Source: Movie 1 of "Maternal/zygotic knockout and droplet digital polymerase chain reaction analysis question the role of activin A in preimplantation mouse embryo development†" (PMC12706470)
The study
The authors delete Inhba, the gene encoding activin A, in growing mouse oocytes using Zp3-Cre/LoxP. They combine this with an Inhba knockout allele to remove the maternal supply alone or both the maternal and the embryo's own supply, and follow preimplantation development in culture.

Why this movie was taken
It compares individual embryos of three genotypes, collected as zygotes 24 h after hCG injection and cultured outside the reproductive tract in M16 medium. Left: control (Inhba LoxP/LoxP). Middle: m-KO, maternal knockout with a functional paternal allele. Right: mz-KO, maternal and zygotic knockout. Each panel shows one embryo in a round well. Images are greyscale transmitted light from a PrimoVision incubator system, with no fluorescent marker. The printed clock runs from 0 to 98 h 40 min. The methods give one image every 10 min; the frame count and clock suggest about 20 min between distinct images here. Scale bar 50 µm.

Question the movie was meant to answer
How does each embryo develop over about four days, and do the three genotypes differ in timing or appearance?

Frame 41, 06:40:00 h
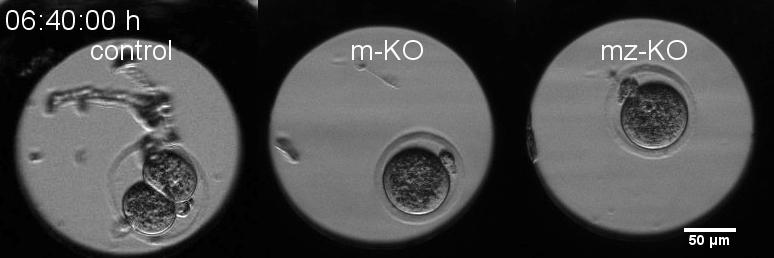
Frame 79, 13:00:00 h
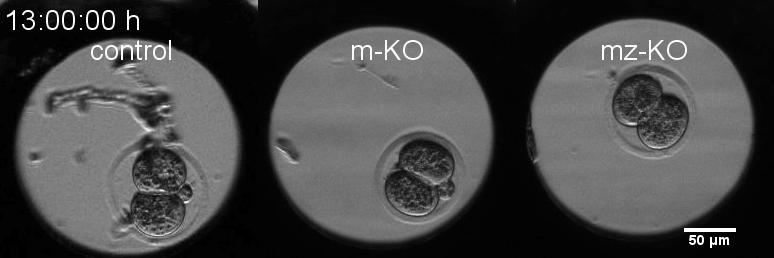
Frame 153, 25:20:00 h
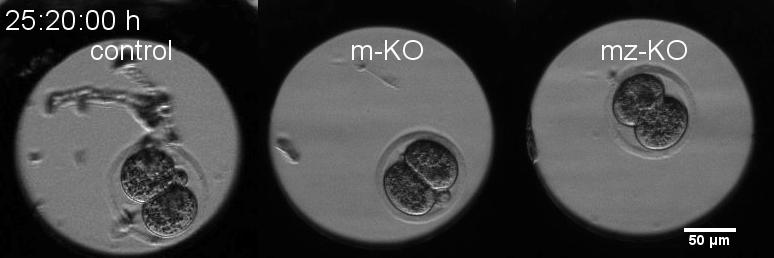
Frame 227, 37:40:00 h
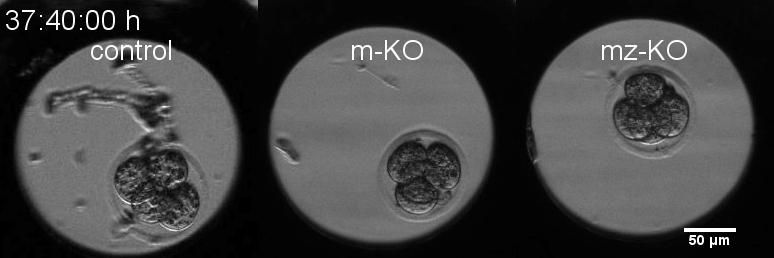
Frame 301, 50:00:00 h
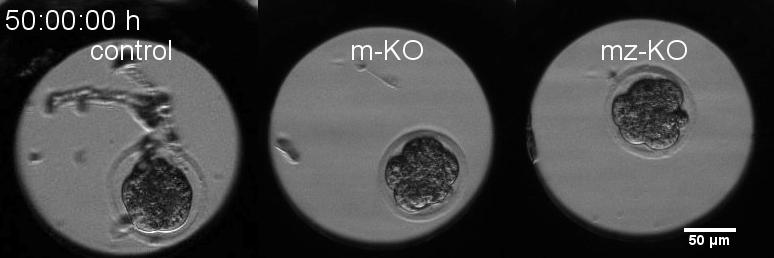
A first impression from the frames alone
Late-starting knockouts catch up cycle by cycle and cavitate before the control. Frames: the control cleaves at about 3 h, the m-KO at about 8 h and the mz-KO at about 10 h, yet the knockouts cavitate at about 69-71 h and the control at about 72 h 30 min. The gain is spread over the second cycle (about 22-23 h against 25 h) and the third (about 12-13 h against nearly 15 h). Inference: the order reverses gradually, so one slow step does not explain it. Possible causes are that activin A restrains the pace, that cavitation follows a clock started at fertilisation rather than at first cleavage, or that this control is slow, perhaps because of its attached material. One embryo per genotype cannot separate these.

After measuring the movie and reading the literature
Movie's slow control embryo mimics knockout catch-up
In this movie of three embryos, the two lacking activin A start dividing late yet show a cavity 2-3 hours before the control, but the paper's plot of 162 embryos shows knockouts still later at cavity formation, so the reversal most likely reflects one control embryo that became slow.

What cannot be settled comes first. The movie holds 3 embryos, 1 per genotype, with no second movie, no rescue and no individual data behind the paper's plots. Cause is therefore untested.

The pattern itself is real. Both knockouts cleave first at 8.2 and 10.2 h against 3.2 h in the control. Their second cycles last 22.1 and 23.1 h against 25.0, and their third about 12.3 and 12.9 h against 14.3. A cavity shows at 69-70 and 70.3 h against 72.2 h. Yet the control stays first through every cleavage and compacts first, at about 50 h against 51.5 and 55 h. The order flips only in the morula. Nor is the mz-KO ahead for long: at 80 h it measures 80 px across, the control 90 and the m-KO 96.

The paper measured the same steps in 101 control, 35 m-KO and 26 mz-KO embryos. In Fig. 3 both knockouts have longer third cycles and cavitate later, and the median lag grows from first cleavage to cavitation, from about 3 to 7 h in m-KO and 1.5 to 4 h in mz-KO (read by eye). Against these distributions the movie's control lies above the upper quartile for second cycle, third cycle and morula period. The m-KO is typical. The best reading, at about 85%, is that one slow control, chosen as an example, creates the appearance of catch-up.

Some evidence points the other way. The mz-KO shown started near the late limit of its group and recovers about 2.5 h relative to it by cavitation. Fig. 3B marks its group's second cycle as shorter than the control's. Hatching time does not differ significantly, and the graphical abstract draws the curves converging there. So partial recovery by late starters is not excluded, but it is not evidence that activin A slows the embryo.

Why this control slowed is unknown. It alone carries debris, but it cleaved first. The knockouts share mothers that the controls do not, so mating time may contribute to the early gap.

Among papers opened, zygotic knockouts show no timing change (PMC11736436). Compensation between second and third cycles is described in cloned embryos, while fertilised ones keep their pace (PMC3329427). Nothing new remains beyond these three embryos.

Two points deserve a query to the authors: Movie 1 is cited for delayed cavitation but shows the reverse, and the text calls the mz-KO second cycle 'extended' where Fig. 3B plots it shorter.

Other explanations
1. Activin A restrains pace, so its loss speeds later cycles: about 3%. For: 2 of 2 knockouts here against 1 control. Against: cc3 is longer in both knockouts (* and ) and tC later (* and *) in 35 and 26 embryos. Rescue not done.
2. Late starters of any genotype make up time, or cavitation follows a clock from fertilisation: about 10%, overlapping with the main explanation because such a clock would also shrink individual differences. For: the late mz-KO gains on its group. Against: population lags do not close by tC. Needs synchronised fertilisation and individual data; not testable, since mating was natural.
3. Debris slows this control: possible contributor, about 20%. It is the only embryo of 3 with attached material, but it also cleaved first. Untested.
4. Different mothers: m-KO and mz-KO come from the same females and controls from others, four females per group (a check and Methods). Fertilisation time and litter are therefore confounded with genotype; this could account for the early start in the control, not for its later slowness.
5. Frame or clock artefact: below 2%. One clock serves all panels and consecutive frames are not near-identical.
6. Cavity-onset reading error by focus or orientation: up to about 1 h, able to shrink the 2-3 h lead but not to explain the cycle lengths.

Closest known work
Nearest for the claim itself: PMC12706470 (source, opened). Same genotypes and parameters; cc3 and tC go the other way.
PMC11736436 (opened, passages; same group, zygotic knockout). Same imaging system and medium; cleavage times, cycle lengths and cavitation unchanged (33 KO, 111 heterozygous, 37 wild-type zygotes recorded in the mixed background). Differs in keeping maternal Inhba.
PMC3329427 (opened, passages). Nearest for compensation as a phenomenon: cloned mouse embryos show a negative correlation between second and third cycles (r2 0.476), so a long two-cell stage is followed by faster development, whereas fertilised (ICSI) embryos keep their pace. The latter goes against general catch-up in fertilised embryos, and against an early cleaver turning slow being usual.
PMC7812486 (opened, passages). IVF embryos differ by hours at third cleavage, partly by sex (about 90% of earliest group male); sex is unknown here.
Left as new: nothing beyond the order seen in these 3 embryos.

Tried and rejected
Texture-area segmentation: failed for the control (debris and zona included) in checks, so not used for it. Circle fits: control unreliable before about 78 h, and one mz-KO misfit at 74 h. First crops cut off embryos; redone. Blend test uninformative: noise dominates. No near-identical consecutive frames, so the suspected 20-min duplication is neither shown nor fully excluded under compression noise; it would not alter the clock. Eight literature searches gave no matching genotype-linked catch-up. My first version said the m-KO and control differ by choice of control alone; the late mz-KO, the shared mothers of the knockouts and the convergence at hatching were added after rechecking.

